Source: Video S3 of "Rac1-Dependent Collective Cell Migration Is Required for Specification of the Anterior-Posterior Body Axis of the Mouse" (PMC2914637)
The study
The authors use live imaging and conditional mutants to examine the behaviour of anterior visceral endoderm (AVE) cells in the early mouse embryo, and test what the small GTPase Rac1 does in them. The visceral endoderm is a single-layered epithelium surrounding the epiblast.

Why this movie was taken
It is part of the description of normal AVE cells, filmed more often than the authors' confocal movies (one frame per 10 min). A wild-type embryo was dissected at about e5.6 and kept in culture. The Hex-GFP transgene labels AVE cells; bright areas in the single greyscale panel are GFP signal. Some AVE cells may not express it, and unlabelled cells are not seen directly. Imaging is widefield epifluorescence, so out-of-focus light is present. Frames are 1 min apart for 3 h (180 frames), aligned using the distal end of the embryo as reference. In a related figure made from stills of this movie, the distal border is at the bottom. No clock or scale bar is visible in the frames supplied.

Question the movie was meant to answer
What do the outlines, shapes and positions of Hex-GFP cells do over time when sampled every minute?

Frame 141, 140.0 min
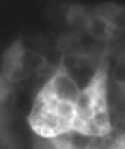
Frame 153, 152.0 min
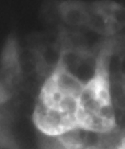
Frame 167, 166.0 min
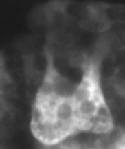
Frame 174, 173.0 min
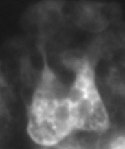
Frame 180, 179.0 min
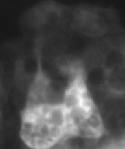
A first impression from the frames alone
The cell splits into a smooth, weak-GFP front and a vacuole-filled rear across a sharp, nearly straight border. Seen: the cytoplasm behind the process dims from about 159 min. By 173-179 min a border roughly perpendicular to the proximodistal axis separates a smooth grey wedge from a bright, compartment-rich rear. GFP diffuses freely, so a lasting step more likely reflects thickness, cell overlap or exclusion of organelles than a GFP gradient. Inference: a barrier, perhaps a cortical or cytoskeletal band, may hold vacuoles out of a thin front. It forms only after the process is established, so front-rear sorting could be a late step that prepares body movement.

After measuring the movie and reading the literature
Dim, thin-looking front ahead of a vacuolated body
In one migrating mouse AVE cell a dim front widens ahead of a bright, vacuole-packed body, most simply a thin foot exposed as the thick body pulls back, which matches the 'snail' shape the authors describe; a second embryo has one cell with a similar layout.

No data here can measure thickness or show a membrane, so the cause of this border is inferred. The step itself is real in one of the two bright cells of Video S3, but narrower than first described.

Between frames 158 and 180 a region beside the dome loses about half its raw signal, most of its net signal loss coming in the first four minutes, while the cell body and right-hand neighbour stay within about 7%. Bleaching or focus loss would not do that. The strip directly under the hair-thin process keeps its net level, and the dome side was already dim, so the dim zone widens rather than the whole front fading. The lobe that fades had itself brightened shortly before. The border retreats from a nearly fixed process base until about frame 170 and then largely holds. It is no sharper than the cell's side edge. Vacuole exclusion is measurable on the dome side only; on the thread side texture does not separate front from rear and is higher in front at the end.

One cell in a second embryo helps. In confocal Video S6 a smooth front and vacuole-packed rear meet at a nearly straight border for about 90 minutes, though the texture contrast fades at the end. There the rear is dimmer, 0.54-0.82 of the front, so a front need not be poor in GFP. In widefield a thin front looks dim because less cytoplasm lies in the light path (inference). The layout was unclear in the Video S7 cell and absent in the right-hand cell of Video S3.

The authors describe migrating cells as snail-like, with a round body, a basal lamella and a leading edge partly covered by the cell in front; bodies pulse while projections are out. A thin foot exposed by a retreating body fits. Apical vacuoles, known in visceral endoderm (PMC6629654, abstract only), would remain in the body for want of space in front.

Two overlapping cells remain a serious rival, supported by the long-lived dome and the edge-like border. An active barrier has no direct evidence. The claim that sorting is a late step preparing movement is not supported: a step existed earlier, and the body edge moves away from the process.

Fig S7 and Fig 9A show the pattern without comment in the text I read. Seven searches and keyword reading of three other papers found no report of it. What remains new is a small unremarked detail of a known shape, in two wild-type cells. Rac1 mutants were not examined.

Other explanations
1. Two cells (about 0.27): a weak-GFP cell carrying dome and process, and a brighter overlapping cell sliding off; the border is a cell-cell edge. For: the dome looks separate and dim from the start; the border is as wide as the cell's left edge; the strip under the thread keeps its level; authors report cells hidden beneath neighbours. Against: the lobe was continuous with, and as bright as, the body at f154; Video S6 shows a similar layout in what the authors traced as one cell. Not excluded; needs a membrane label.
2. Active cortical or cytoskeletal band holding vacuoles back (about 0.06): straight borders in 2 cells are compatible; no band is seen and no label exists. Untested.
3. Dome (nucleus or giant vacuole) flattening into the front (about 0.05): dome-side signal is dim throughout (about 0.1-0.4 of body), but the dimming occurs left of it.
4. Focus, bleaching or display artefact as sole cause (about 0.02): onset precedes the background drop; body, neighbour and sharpness are steady then. It may alter contrast after f165.

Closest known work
Nearest opened: PMC2914637 (source). Same cells, snail shape, basal lamella under the neighbour; left over is only the uncommented front/rear vacuole layout with a straight border.
PMC11511681 (opened by keyword): lattice light-sheet of AVE basal projections, length changed in Sema6d mutants; no 'vacuol' passage returned.
PMC3274502 (opened by keyword): VE stays single-layered during rosettes; no organelle sorting found.
PMC9751397 (opened by keyword): keratin 8 apical and basal in columnar AVE cells; no front-rear band in passages returned.
PMC6629654 (not opened, abstract only): numerous apical vacuoles/lysosomes in VE, which fits vacuoles staying in the body.
PMC4289176 (not opened, abstract only): leading-process actomyosin positions organelles in neurons; different cell.

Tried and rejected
Focus loss, bleaching, saturation and duplicates as sole cause. Border fits at f153-158 locked onto vacuoles and the f180 rear-edge fit failed; both discarded. 'Late step': a dim/bright step lay under the dome long before, and in Video S6 a vacuole-texture difference is there at frames 5-6, as the process becomes clear. 'Prepares body movement': within frames 160-180 border and rear move distally, away from the process; the movie ends, so later movement is untested.

